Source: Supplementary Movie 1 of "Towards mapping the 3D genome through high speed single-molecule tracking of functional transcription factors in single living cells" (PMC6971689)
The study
The authors build a fast fluorescence microscope with a cylindrical lens in front of the camera, so that the shape of a fluorescent spot depends on its depth. They use it to locate a DNA-binding protein in 3D in living budding yeast (Saccharomyces cerevisiae), as a marker of genome position.

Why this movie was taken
It is an example of the raw live-cell data used for tracking. The cells (strain YML14) carry genomically integrated Mig1-GFP, a zinc-finger transcription factor that represses genes for using non-glucose carbon sources, shown in green. The strain also carries Nrd1-mCherry as a nuclear marker, but no separate red panel appears in the frames seen. Cells were grown in minimal medium with 4% glucose and imaged on an agarose pad under intense laser illumination that excites all GFP at once. Single panel; printed clock from 0.000 to 1.490 s, about 5 ms per distinct frame (frames appear duplicated in the file). Scale bar 5 µm.

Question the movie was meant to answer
How is Mig1-GFP signal distributed in living cells, and how does it behave over milliseconds to about a second under this imaging?

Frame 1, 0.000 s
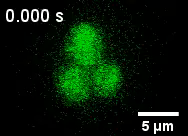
Three budding yeast cells lie in a tight cluster, and Mig1-GFP fills much of each cell body with no single molecule yet resolvable. Mig1 links sugar supply to gene expression. Other work shows that in abundant glucose it is dephosphorylated, concentrates in the nucleus and recruits the Cyc8-Tup1 corepressor to genes such as those for sucrose and galactose use. When glucose falls, the kinase Snf1 phosphorylates it and the exportin Msn5 returns it to the cytoplasm.

These cells grew in 4% glucose, so Mig1 should be most concentrated in nuclei, though not only there: counts in high-glucose cells put about 230 of 800 molecules in the nucleus and the rest in a cytoplasmic pool (PMC5602325). The signal is in fact denser in part of each cell: a broad core in the upper, roughly 5 µm long body, and a patch near the outer side of one lower cell. These are plausibly nuclei, but without a visible Nrd1-mCherry signal I cannot confirm that. The surrounding haze is probably cytoplasmic Mig1, with some autofluorescence and blur. The upper body's single smooth oval outline, about 4.5 by 5 µm, fits one cell.

At this moment almost every mature GFP can still emit, so too many molecules overlap to be told apart. Intense excitation should now bleach them, perhaps leaving few enough for individual Mig1 molecules or clusters to be tracked.

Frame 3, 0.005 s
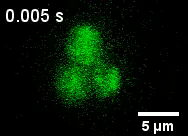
Mig1-GFP is probably starting to bleach: after 5 ms the signal over the whole cluster has dropped by about 9%, most in the lower-left cell, and the diffuse haze has thinned. A drop of that size over thousands of photons is too large for photon counting alone, though a change in laser output cannot be excluded, so later frames must show a continued decline.

Mig1 itself is unlikely to have relocated. In other work tracked Mig1 foci diffuse at about 1 µm²/s (PMC5602325), which covers only 0.1 to 0.2 µm in 5 ms; unclustered Mig1 is probably faster, but nuclear export of the population after glucose loss takes far longer than milliseconds. The dimming therefore more likely reflects GFPs going dark than Mig1 leaving.

In the lower-right cell, the dense outer patch stays in place and stands out more clearly from its dimmer surroundings. That persistence fits a real Mig1-rich compartment, probably the nucleus. The weaker area beside it could be cytoplasm or a Mig1-poor vacuole, but noise could also exaggerate the contrast. Single molecules remain unresolved.

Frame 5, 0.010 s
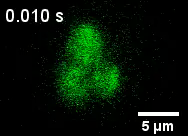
Mig1-GFP keeps the same arrangement in all the cells while its overall signal falls again, by a further 7 to 9% in each of the three cells. A second similar drop, shared by every cell and larger than frame-to-frame scatter, points to bleaching more than to counting noise.

The Mig1-rich patch along the outer side of the lower-right cell has now held its place through three exposures. Because photon noise is independent in each exposure, the patch is probably a real compartment, and a nucleus fits best in 4% glucose. The lower-left cell shows no such fixed patch: its densest area is looser and differently shaped from 5 ms ago, so its nucleus may lie out of focus, or too few photons were collected to outline it.

The fine grain changes everywhere between frames, so it reflects photon counting and not Mig1 molecules or clusters. Too many GFPs probably still emit for single molecules to stand out.

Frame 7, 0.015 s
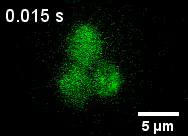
Mig1-GFP is losing fluorescence quickly without leaving its compartments: this 5 ms brings the largest drop so far, about 14% over the cluster, most clearly in the upper body, whose dense core stands out less sharply. With three drops in a row the signal is down by more than a quarter in 15 ms, far beyond photon noise, so bleaching is the likeliest cause.

The lower-right cell keeps its Mig1-rich patch and has dimmed less there. If each GFP had the same chance of bleaching, every region should lose a similar fraction, so the difference could come from uneven illumination, from noise, or from autofluorescence fading at its own rate. It need not mean that Mig1 is more stable or more tightly bound in that cell.

The patch's brightest part now sits slightly lower and looks more compact, but 5 ms is too short for a nucleus to move or reshape noticeably, so this is probably photon sampling. My earlier description of the patch as fixed holds for its general location, not its outline. No individual Mig1 molecule or cluster can yet be distinguished.

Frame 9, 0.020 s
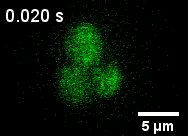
Mig1-GFP stays in the same cells and compartments, and this interval shows no clear redistribution. The lower-left cell loses about 14% and looks more even, which fits continued bleaching, while the upper body has scarcely dimmed. Its grain looks dense toward the side nearer the lower-right cell, but the core has not regained the signal it lost by 0.015 s and, averaged over its own width, is still densest in its far half. Bleaching remains the likeliest cause of the decline, which has taken about a third of the signal in 20 ms.

In the lower-right cell, the Mig1-rich patch persists, and its brightest part has spread back upward. That reversal within 5 ms supports photon sampling over nuclear movement and leaves the patch's general location as the dependable feature. A nucleus still fits.

The lower-left cell again lacks a stable dense region, perhaps because its nucleus is out of focus. Single Mig1 molecules or clusters remain unresolved, probably because many overlapping GFPs still emit.

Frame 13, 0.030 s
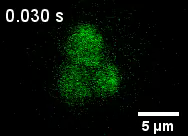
Mig1-GFP keeps losing signal while staying in its compartments. Over these 10 ms all three cells dim by a similar 12 to 16%, the upper body mainly in its lower half and the lower-right cell around its patch, so the decline is now nearly even between cells, as bleaching under shared illumination predicts.

The upper body's densest region again looks centred toward its far end. Smoothed over the width of a nucleus, it has stayed there in every exposure so far, so the dense grain near the lower-right cell at 0.020 s was photon sampling, not Mig1 moving across the cell. A Mig1 focus diffusing at about 1 µm²/s would anyway cover only about 0.2 µm in 10 ms. A fixed far-end site makes a nucleus plausible there too.

The lower-right patch keeps to the cell's outer side, now concentrated in an area under 2 µm across. That is about the size of a yeast nucleus, which strengthens the nuclear reading without proving it. Single Mig1 molecules remain unresolved.

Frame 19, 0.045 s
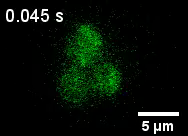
Mig1-GFP goes on fading gradually in place, as bleaching would predict. Over these 15 ms the upper body and the lower-left cell each lose about a tenth of their remaining signal, and the lower-right cell only a few per cent, while no compartment visibly gains the signal lost.

The lower-right cell keeps its Mig1-rich region along the outer side. In this one exposure it forms a band nearly 3 µm long, but over the interval as a whole it is about 2 by 1 µm at half height, still within the size of a yeast nucleus. Its place is reproducible; its outline in a single exposure is not.

The upper body still has a denser core in its far half, and the extension toward the lower cells seen now does not last through the interval. Averaged over these exposures the core is about 3 by 2 µm, somewhat larger than one yeast nucleus of about 2 µm, which blur and overlying cytoplasmic Mig1 could explain. No single Mig1 molecule or cluster persists.

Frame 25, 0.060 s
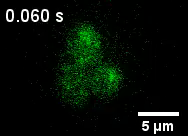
Mig1-GFP keeps fading without moving between compartments, and its remaining signal now looks more concentrated. Over these 15 ms the upper body dims through its lower half but keeps a dense area near its far end, and the lower-left cell stays diffuse. Bleaching explains this if it thins the weak surroundings toward background while Mig1-rich regions still emit enough to stand out.

In the lower-right cell, the outer patch has tightened from a band into a core about 1 µm across, toward the upper body. Much of this tightening came in the last 5 ms, when diffusion at 1 µm²/s would carry Mig1 only 0.1 to 0.2 µm, so the nucleus or its Mig1 pool probably did not contract. Other work reports that Mig1 forms clusters of several molecules in yeast. This core could be an early sign of one emerging from the bleaching background, but photon sampling explains it equally well unless it persists and can be followed.

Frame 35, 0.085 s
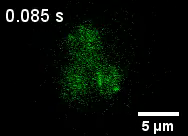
Mig1-GFP has now given its first candidates for single molecules or clusters, both in the lower-right cell and both new within the last 5 ms: a narrow streak about 1.5-2 µm long on the inner side, and a compact spot under 1 µm across at the outer edge. They stand out from the grain far more than earlier fluctuations. The cylindrical lens stretches a point source in one direction or the other according to depth, so the streak is probably an out-of-focus emitter, not a filament. Either could be Mig1 entering the focal range, slowing, or a GFP returning from a dark state, but each needs to recur.

The core I flagged at 0.060 s dispersed by the next exposure, so it was not an emerging cluster. The new pair lies about 2 µm apart, hard to fit in one nucleus, so one may be cytoplasmic.

The upper body's dense far end persisted until 0.080 s, then dimmed abruptly, a larger step than steady bleaching predicts.

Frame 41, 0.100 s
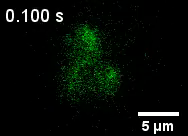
Mig1-GFP keeps fading while its reproducible dense regions stay put. The streak and outer-edge spot in the lower-right cell were gone by the next exposure, 5 ms later. A focus change is unlikely for a molecule diffusing at about 1 µm²/s, so blinking, bleaching, much faster motion or noise could explain them. Without recurrence, neither should count as a tracked Mig1 molecule or cluster.

In the same cell, the Mig1-rich patch on the outer side is visible in all three new exposures, ending roughly 1-1.5 µm across and slightly farther inward. Its recurrence still favours a nuclear pool, while the small shift fits photon sampling.

The upper body's far end has regained a dense region about 3 µm long as its surroundings thinned. I gave too much weight to its abrupt dimming at 0.085 s: bleached GFP does not recover, so that drop was probably fluctuation or reversible blinking. The lower-left cell is now sparser, consistent with continued bleaching.

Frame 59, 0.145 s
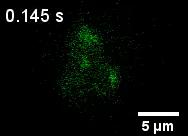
Mig1-GFP continues to bleach in place, and its dense regions stand out as the haze thins. Over these 45 ms the lower-left cell and the lower half of the upper body lose over a third of their signal, the two dense regions nearer a fifth to a quarter, with no lasting gain elsewhere.

In the lower-right cell, the outer Mig1-rich patch spreads out at 0.120 s but is compact again at 0.130 and 0.140 s, then ends as an upright band roughly 1 by 2.5 µm. Its location still favours a nuclear pool. The lens can stretch a point source with depth, but a Mig1 focus at about 1 µm²/s would change depth by only about 0.1 µm in 5 ms, so the last elongation is more likely photon sampling or a changing set of emitters.

The upper body's far-end region has narrowed to about 2 µm, which now allows a nucleus. A patch about 1 µm across appears 3 µm away, where the upper body meets the lower-left cell. It is absent at 0.140 s but was there at 0.135 s, so it already recurs. Overlapping haze from the two cells could brighten that contact, as could a small Mig1 pool outside the nucleus.

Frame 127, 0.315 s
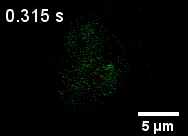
Mig1-GFP has bleached well beyond frame-to-frame flicker: over these 170 ms the overall signal falls by more than half, while what remains stays within the same cell outlines. This longer run makes bleaching much firmer as the main cause.

The upper body keeps its Mig1-rich far end through 0.295 s, flickering as it fades: three compact spots line it at 0.210 s, it is weak at 0.255 s, dense again at 0.290 and 0.295 s, then mostly weak from 0.300 s. A Mig1 focus at about 1 µm²/s would spread only about 0.3 µm in 25 ms, so bleaching or blinking of a few remaining GFPs is likelier than exit from a nucleus.

The lower-right cell's outer site is now the brightest. It shows a compact spot at 0.235 s and an upright band over 0.270 to 0.285 s, then a spot at its upper end at both 0.310 and 0.315 s, about 0.1 µm apart. Signal that holds from one exposure to the next is hard to explain by photon noise, so small groups of Mig1 may be standing out here.

The patch at the upper body's contact with the lower-left cell returns at 0.175 and 0.260 s, suggesting a diffuse pool or overlapping cells more than one cluster.

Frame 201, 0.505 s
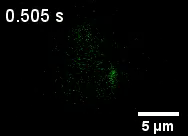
Bleaching has removed enough Mig1-GFP haze for individual foci to be followed from one 5 ms exposure to the next. At 0.355 to 0.365 s a spot about 0.5 µm wide holds its place on the inner side of the lower-right cell, beside another at the outer site. From 0.400 to 0.450 s a compact focus stays at that cell's outer edge in essentially every exposure. It drifts only about 0.2 µm over the first 40 ms, about half the typical 0.4 µm for a focus free to diffuse at 1 µm²/s. Slow or confined Mig1, perhaps a cluster held on chromatin, fits better than photon noise. Other work tracks Mig1 foci in living yeast for up to several hundred milliseconds (PMC5602325). A second spot moves about 0.7 µm near the inner edge over 0.445 to 0.465 s, fast enough for a mobile molecule or cluster.

At 0.505 s a focus about three times as strong as these appears within 5 ms, roughly 1 µm from the earlier one and upright, about 0.6 by 1.5 µm. It is probably a different emitter entering the focal range, and a group of GFPs more than one.

The upper body's far end brightens at 0.380 s before fading from 0.475 s. The lower-left cell is nearly lost into background.

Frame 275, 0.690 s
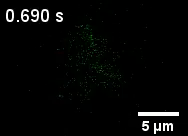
Mig1-GFP now shows foci that last several exposures and then vanish, all at the lower-right cell's outer site. The strong focus stays from 0.505 to 0.520 s within about 0.3 µm. It is upright through 0.515 s, then wider than tall at 0.520 s with less than half the signal. The cylindrical lens would give that change in orientation if the focus crossed the focal plane, though loss of some emitters could reshape it too. A compact spot about 0.4 to 0.6 µm wide remains at 0.535 and 0.540 s.

Another focus stands about 0.8 µm away at 0.585 and 0.590 s, and again from 0.600 to 0.610 s, holding to about 0.1 µm. A third stays near the first position from 0.635 to 0.650 s. Repeated appearances within an area smaller than a nucleus favour a lasting Mig1-rich site, perhaps nuclear, with GFPs blinking or clusters passing through focus. A focus diffusing at 1 µm²/s would move only about 0.25 µm in 15 ms, so these short runs do not prove binding.

The upper body's far end emits weakly, with a streak at 0.565 and 0.570 s. The haze falls by about a third.

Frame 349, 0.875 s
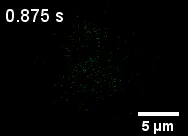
Mig1-GFP is close to the few-emitter regime: compact foci stand out for several exposures above a haze that thins by a further quarter to a third over these 185 ms. Most of the bleaching is behind us, and part of what remains may be autofluorescence.

The lower-right cell's outer site emits again. A focus sits at its lower end in all five exposures from 0.740 to 0.760 s, within about 0.15 µm, followed at 0.765 s by an upright streak about 1 µm away. This supports a lasting Mig1-rich site. At 0.845 s a spot lies on the cell's inner side, and at 0.850 and 0.855 s a brighter one lies about 0.7 µm nearer the outer site. A focus at 1 µm²/s would cover only 0.1 to 0.2 µm in 5 ms, so the first step is either one fast molecule or two emitters.

The upper body shows a spot at its far end at 0.785 s, two there at 0.805 s, and one on its flank from 0.850 to 0.860 s that holds within about 0.25 µm. Each could be a single Mig1 molecule or a small cluster in focus, lost within 5 to 25 ms by bleaching, blinking or a move out of focus.

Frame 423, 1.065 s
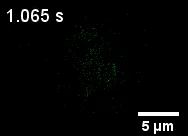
Mig1-GFP is now mostly a faint, nearly steady haze, with the lower-right cell's outer site still the most active emitter. A focus sits at its lower edge from 0.880 to 0.895 s and at 0.905 s, within about 0.3 µm, which fits one slow or confined molecule or cluster. Others follow at 0.925 to 0.930 s and 0.940 to 0.950 s, each up to about 1.4 µm from the last. The site therefore lasts while its emitters change, as expected if different Mig1 molecules return from a dark state or come into focus in one nucleus.

A focus recurs there at 1.055 and 1.060 s, then at 1.065 s an upright streak about 1 µm long lies over 1 µm away. A Mig1 focus at about 1 µm²/s would cover only 0.1 to 0.2 µm in 5 ms, so the streak is almost certainly another emitter. The lens may be reporting its depth, but it is not evidence of stable DNA binding.

The upper body's far end emits in a tall streak at 0.975 s, a weaker spot at 0.980 s and another spot at 1.010 s, so its Mig1-rich site is not exhausted. The lower-left cell shows one bright spot at 1.045 s.

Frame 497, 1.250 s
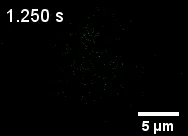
Mig1-GFP is now close to exhausted: its haze declines slowly, by about a quarter over this interval, and brief local emission stands above it. The thin look at 1.250 s lies within the exposure-to-exposure variation and marks no new bleaching step.

The lower-right cell's outer site shows two compact spots about 1.5 µm apart at 1.095 s, a single one at 1.130 s and weaker signal at 1.190 and 1.195 s, which again supports a lasting Mig1-rich site, perhaps nuclear.

Where the upper body meets the lower-left cell, a spot recurs at 1.195, 1.205, 1.220, 1.230 and 1.235 s within about 0.4 µm. At 1.220 s a second spot lies about 1.8 µm from it and is gone 5 ms later. The recurring one could be a slow Mig1 molecule that blinks, or different emitters in a small pool, and it lies far from the upper body's dense end, so it is probably not in that nucleus.

The upper body's far end brightens at 1.245 s and then shows a loose patch about 2 µm across, where Mig1 signal was often dense before. Its nucleus-like size and recurring place favour a residual nuclear pool, not Mig1 arriving from the contact zone over 3 µm away.

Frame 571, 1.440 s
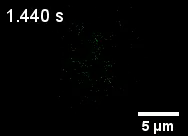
Mig1-GFP is sparse, its haze thinning only slightly more, and compact emitters briefly stand out, some for more than one exposure. A spot near the lower-left cell's outer edge is present at 1.280 s and brighter at 1.285 s, in the same place to about 0.1 µm, so that cell still holds emitting GFP. It is gone by 1.290 s, as bleaching, blinking or leaving focus would predict.

A flattened streak appears near the boundary of the upper body and lower-right cell at 1.360 s, and an upright one, about 0.3 by 0.8 µm, in the upper body's lower half at 1.375 s. Each lasts one exposure. Their opposite orientations would fit emitters on opposite sides of the focal plane, as the cylindrical lens encodes depth, though few photons were collected.

The upper body's far end emits from 1.360 to 1.370 s and at 1.405 s, and the lower-right outer site from 1.380 to 1.390 s and 1.400 to 1.405 s. These are the same two places as before, suggesting residual Mig1 pools, plausibly nuclear, with no sign of continuous binding by one molecule. The upper body's weak spot at 1.440 s, about 2.5 µm from the 1.375 s emitter, is probably a different molecule, or noise.

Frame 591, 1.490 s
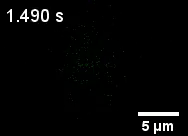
Mig1-GFP ends the movie nearly exhausted: over these 50 ms the faint haze stays about as thin, and no Mig1-rich region brightens consistently. The weak spot in the upper body at 1.440 s is followed 5 ms later by one about 0.8 µm away. A Mig1 focus at about 1 µm²/s would typically cover 0.1 to 0.2 µm, so the second is probably another emitter or noise, and it is lost by 1.455 s.

At 1.490 s a thin streak nearly 2 µm long appears near the junction of the upper body and lower-left cell, absent 10 ms before. It could be one out-of-focus emitter stretched by the lens, several emitters or noise.

Too few photons now remain to follow any molecule; the useful window for tracking was earlier, roughly 0.35 to 0.95 s, when foci could be followed over several exposures. The firmest results are bleaching in place, two recurrent Mig1-rich regions, and foci that hold position there for tens of milliseconds. These fit nuclear Mig1 in 4% glucose, with no sign of bulk export.

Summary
Mig1 represses genes for using non-glucose sugars. In other work, abundant glucose keeps it dephosphorylated and concentrated in the nucleus, though a larger number of molecules stays in a cytoplasmic pool (PMC5602325), and Snf1 phosphorylation with Msn5 export removes it when glucose falls. Here, in 4% glucose, Mig1-GFP signal filled much of each clustered yeast cell at 0.000 s, with denser regions too crowded to resolve into molecules. It then faded in place, to half by about 0.05 s and to under a tenth by 0.5 s. As the haze thinned, two dense regions stood out in fixed places, at the upper body's far end and on the lower-right cell's outer side. From about 0.35 s, compact foci could be followed across consecutive 5 ms exposures, mostly at the lower-right site: one from 0.400 to 0.450 s, a strong one from 0.505 to 0.520 s, and others at 0.635–0.650, 0.740–0.760 and 0.880–0.905 s. By 1.490 s the signal was almost gone. Bleaching is the likeliest cause of the decline: no compartment lastingly gained signal, and nuclear shuttling of the Mig1 population takes minutes (PMC7524853).

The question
The movie answers much of it. Mig1-GFP signal is cell-wide but uneven, with a dense patch in the lower-right cell and a dense far end in the upper body that keep their places from the start. These are plausibly nuclei, each about 2 µm or less across in averaged exposures, but without visible Nrd1-mCherry I cannot confirm it, and some haze may be autofluorescence or blur. Over milliseconds the signal bleaches in place; over tens of milliseconds foci appear, hold position to about 0.1–0.3 µm, and vanish by bleaching, blinking or leaving focus. The 0.400 s focus drifted only about 0.2 µm in 40 ms, about half of what free motion at 1 µm²/s predicts, so slow or confined Mig1 is likely there. The 0.505 s focus changed from upright to wide by 0.520 s, as the depth-encoding lens would give for a focus crossing the focal plane. Diffusion coefficients, molecule numbers and calibrated depth remain unmeasured.

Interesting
Foci returned repeatedly to the lower-right cell's outer site, with slightly different positions each time. Mig1 clusters may sit on chromatin in that nucleus and blink, or successive clusters may pass through focus; other work finds nuclear Mig1 foci of about 19 molecules on average that turn over in more than 100 s (PMC5602325). I am confident of the recurrence, unsure of the cause. Simultaneous Nrd1-mCherry imaging, and a DNA-binding mutant of Mig1 compared with fixed cells, would help separate these.

The cells faded unevenly: the lower-left cell halved in about 35 ms and was nearly dark by 0.5 s, while the lower-right patch took about 75 ms to halve. This could reflect different Mig1 content, focus or illumination, and the display may hide the faintest signal. I am fairly sure of the difference, with low confidence that it is biological. Measuring background-corrected decay in many cells across several focal planes would test it.

Signal extended well beyond the dense regions despite high glucose. A cytoplasmic Mig1 pool is expected from counts in other work, but autofluorescence and blur also contribute, so confidence in its size is low. Untagged cells imaged identically, plus confocal sections with a nuclear marker, would measure each contribution.

